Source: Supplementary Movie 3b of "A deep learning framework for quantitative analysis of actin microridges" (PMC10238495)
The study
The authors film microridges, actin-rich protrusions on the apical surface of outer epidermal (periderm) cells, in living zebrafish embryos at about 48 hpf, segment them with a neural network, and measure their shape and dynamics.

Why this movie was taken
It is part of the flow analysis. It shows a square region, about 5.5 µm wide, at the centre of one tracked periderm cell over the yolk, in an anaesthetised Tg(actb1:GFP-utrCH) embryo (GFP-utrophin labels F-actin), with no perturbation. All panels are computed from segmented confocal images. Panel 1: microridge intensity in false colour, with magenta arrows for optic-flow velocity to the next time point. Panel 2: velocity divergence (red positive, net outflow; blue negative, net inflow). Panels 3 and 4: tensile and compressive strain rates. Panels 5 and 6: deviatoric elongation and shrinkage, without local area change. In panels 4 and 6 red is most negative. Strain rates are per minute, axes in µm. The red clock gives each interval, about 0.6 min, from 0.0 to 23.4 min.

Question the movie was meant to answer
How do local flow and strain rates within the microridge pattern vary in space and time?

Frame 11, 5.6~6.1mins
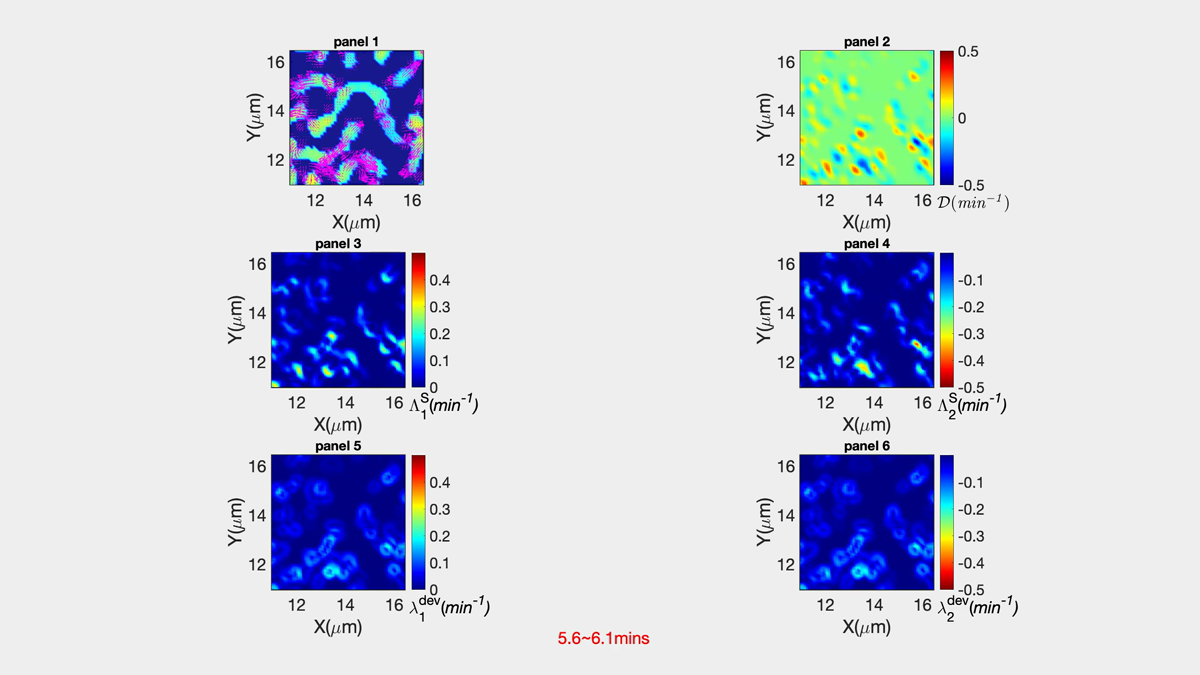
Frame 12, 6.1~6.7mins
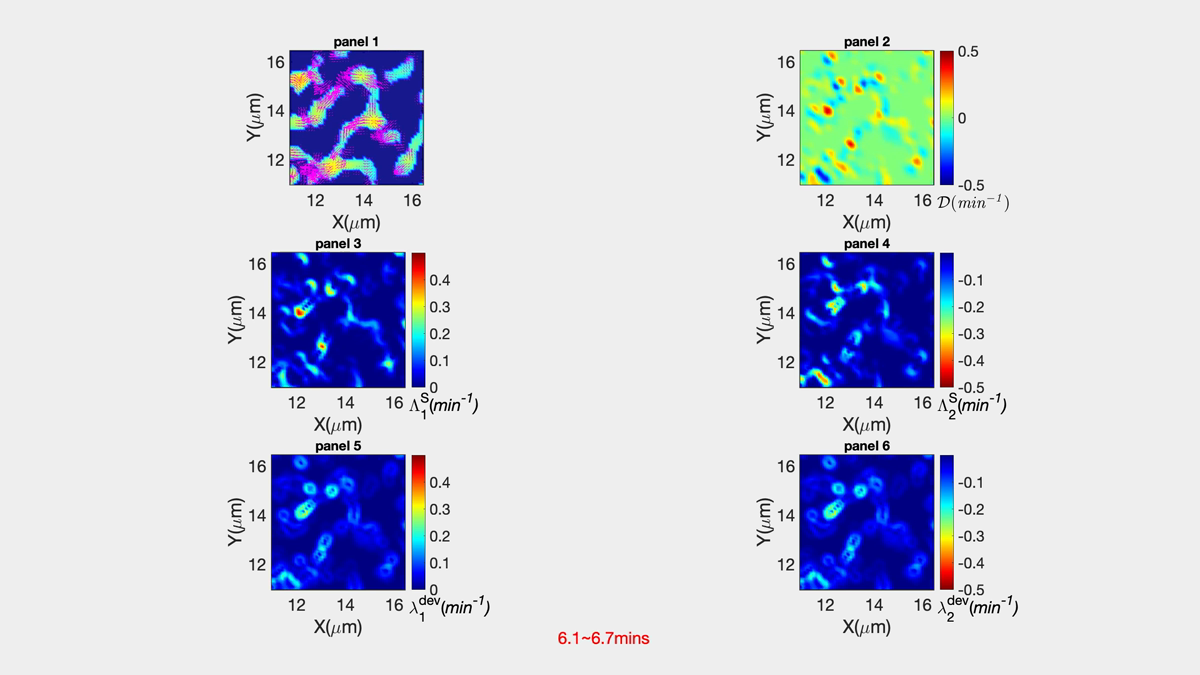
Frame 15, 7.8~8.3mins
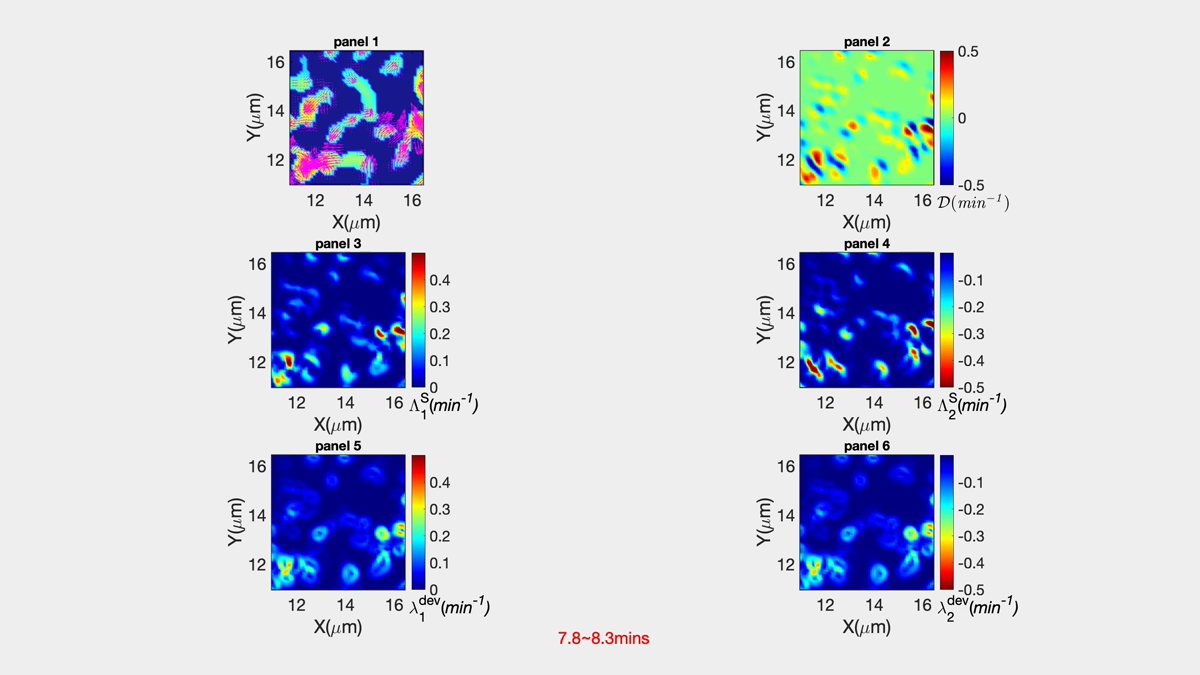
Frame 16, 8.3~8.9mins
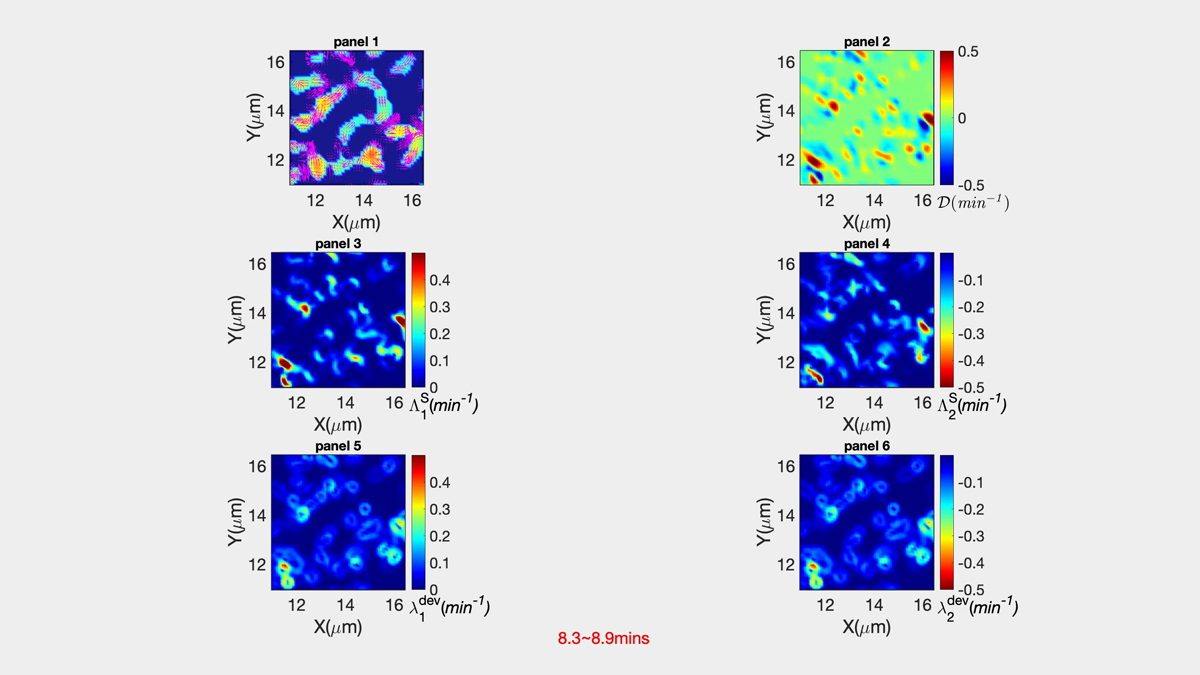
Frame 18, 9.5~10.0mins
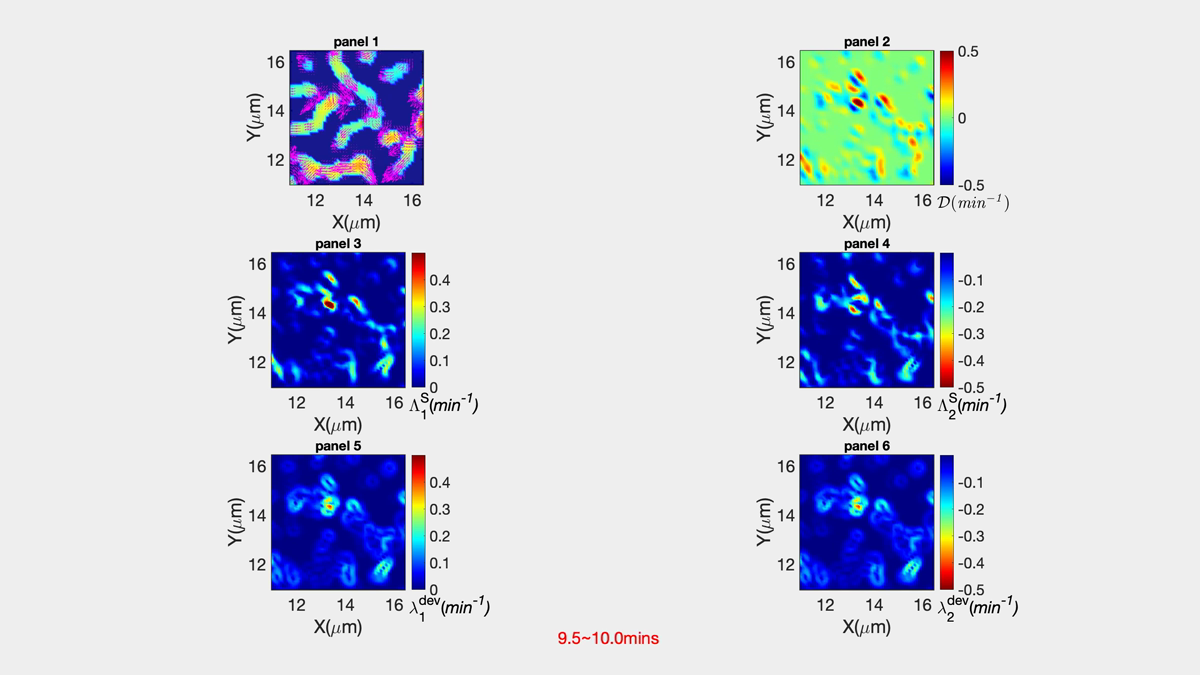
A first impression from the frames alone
Finished frames, not raw images, were probably sorted as text, so the strain maps the notes discard may be valid. Seen: the arch layout appears at exactly frames 11, 22, 33 and from 38 to the end of a 42-frame file. Inference: 42 outputs numbered 2-43, sorted as text, read 10-19, 2, 20-29, 3, 30-39, 4, 40-43, 5-9, which puts the early ones at exactly those positions. Numbering 1-42 would put them one place later at the first three. The true order is then frames 11, 22, 33, 38-42, 1-10, 12-21, 23-32, 34-37. A loop starting at 2 suggests one rendered frame per image pair, with the red clock added after sorting. Frames 22 and 33 are among the quietest strain maps although their layouts differ strongly from their file neighbours, which is easier to explain if flow was computed before sorting. This challenges the summary's advice to ignore 5.0-6.1, 11.1-12.2, 17.2-18.3 and 20.0-20.6 min. Alternative: 43 input images were sorted and panel 1 shows the second of each pair. In that case frame 1, the most widely strained map, would also be invalid.

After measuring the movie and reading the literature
Scrambled frames corrupt the strain maps too
The images of this movie were put in text-sorted instead of time order before the flow was calculated, so the strain maps at the jumps (11 of 42 frames) mix moments minutes apart and do not show real cell mechanics.

Untestable here: file names and timestamps, so the cause is inferred from the order alone.

Microridges on zebrafish periderm cells bend, merge and break over minutes, so a faithful film should change gradually. This one does not: an arch-like layout appears at frames 11, 22, 33 and from 38 on. The reader proposed that finished panels were sorted as text after valid flow analysis, so that the strain maps at the jumps could be rescued. The scramble is real; the rescue fails.

Movie 3a shows the same patch without arrows and matches panel 1 in 42 of 42 frames. Neighbours across breaks correlate at only 0.35-0.47. In the order 11, 22, 33, 38-43, 1-10, 12-21, 23-32, 34-37 all 42 steps reach 0.77. A blind shortest path through whole-cell Movie 1 returns exactly this order. It is what text sorting does to names 1-43 with a non-digit after the number; starting at 2 leaves image 43 unplaced. Movies 2 and 4a fit only partly: the rule beats file order, but two frames match poorly.

The order was therefore wrong before flow was computed. I recomputed Lucas-Kanade flow for every pair of outer images. File neighbours f-1 and f+1 ranked first of 1,806 pairs in 40 of 41 frames, including 10 of 11 at breaks, and beat the true neighbours in 9 of 9 testable break frames. Movie 4b agrees at 3 of 3 testable breaks, but weakly: the file pair ranks first in only 12 of 19 frames. In 3b, maps of frames 10-12, 21-23, 32-34, 37 and 38 mix distant times and should be ignored.

The argument from quietness reverses. The time derivative spans f-1 to f+1, so a misplaced middle image drops out, and images 21/23 and 32/34 are truly consecutive. This fits frames 22 and 33 but not frame 11, which is of ordinary strength.

Frame 1, the most strained map, fits best with an empty image before it, perhaps a start-up effect; Fig. 5 uses that frame. 4b did not reproduce this, and one flank series in Supplementary Fig. 4 starts low.

Two leads are inferred. Supplementary Fig. 4 has lows near 11.7, 17.8 and 23.9 min, as an 11-image rhythm would give, so some reported periodic fluctuation may come from file order. And the movie's divergence behaves as dVy/dx + dVy/dy.

The nearest paper opened besides the source, PMC4309568, describes the ordinary ridge movements. None of this is new biology. A rerun in numeric order would settle the leads.

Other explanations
1. Finished frames were sorted after valid flow computation (the reader's view): under 1%. It predicts true-order neighbours at breaks; they lose in 9 of 9 testable frames, and Movie 3a, without arrows, has the same scramble.

2. Numbering 2-43 or 2-44: under 3%. It cannot place image 43 (42-43 similarity 0.82, 43-1 0.81) without a poor step.

3. The tissue really returns to an earlier layout, or the stage or focus jumps: under 1%. One arithmetic reordering makes 42 of 42 steps smooth in the patch and is recovered blind from the whole cell.

4. Input images sorted and panel 1 shows the second of each pair: rejected. Gradient at f with images f-1 and f+1 fits best (0.569), against 0.303 for f-1 to f and 0.321 for f to f+1. Its warning about frame 1 may still be right, for another reason: an empty first buffer.

5. Quiet 22 and 33 mean that flow was valid: rejected. With a central difference the foreign middle image drops out of the time derivative and its two neighbours are consecutive. Frame 11 shows that this lowers strain only when those two neighbours also happen to be well aligned.

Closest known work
Nearest opened: PMC10238495 (source): same data; calls the series consecutive and does not mention the scramble in the passages read. PMC4309568 (opened at passages): microridges in zebrafish larvae shift by bending, merging and breaking over minutes, the ordinary biology left once order is restored; nothing on frame order or strain. PMC4895443, PMC7535935 and PMC6704121 (search openings only): microridge length control and structure. Searches for a correction, for file-sorting errors and for optical-flow order checks returned nothing on point. Text sorting of unpadded numbers is a common pitfall (established knowledge). What is left as new is only the defect in this data set: the exact order, and that flow was computed after it.

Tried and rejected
A first all-pairs fit using the true divergence found no pattern (best |r| about 0.2, even for ordinary frames). It failed its positive control and was discarded; freeing the four gradient weights solved it. Unshifted image correlation misled because the crop jitters (11-22 read 0.01); shift-tolerant matching gave 0.86. Spectral ordering was noisy (Spearman -0.89 with the proposed order). Direct warping by the drawn arrows was not done, because they are dense and overlap; predicting panel 2 replaced it. In 4b the frame 1 empty-buffer test was inconclusive (0.22 against best pair 0.24), and 7 of 19 frames had a best pair other than the file pair. Acquisition timestamps and file names could not be checked.

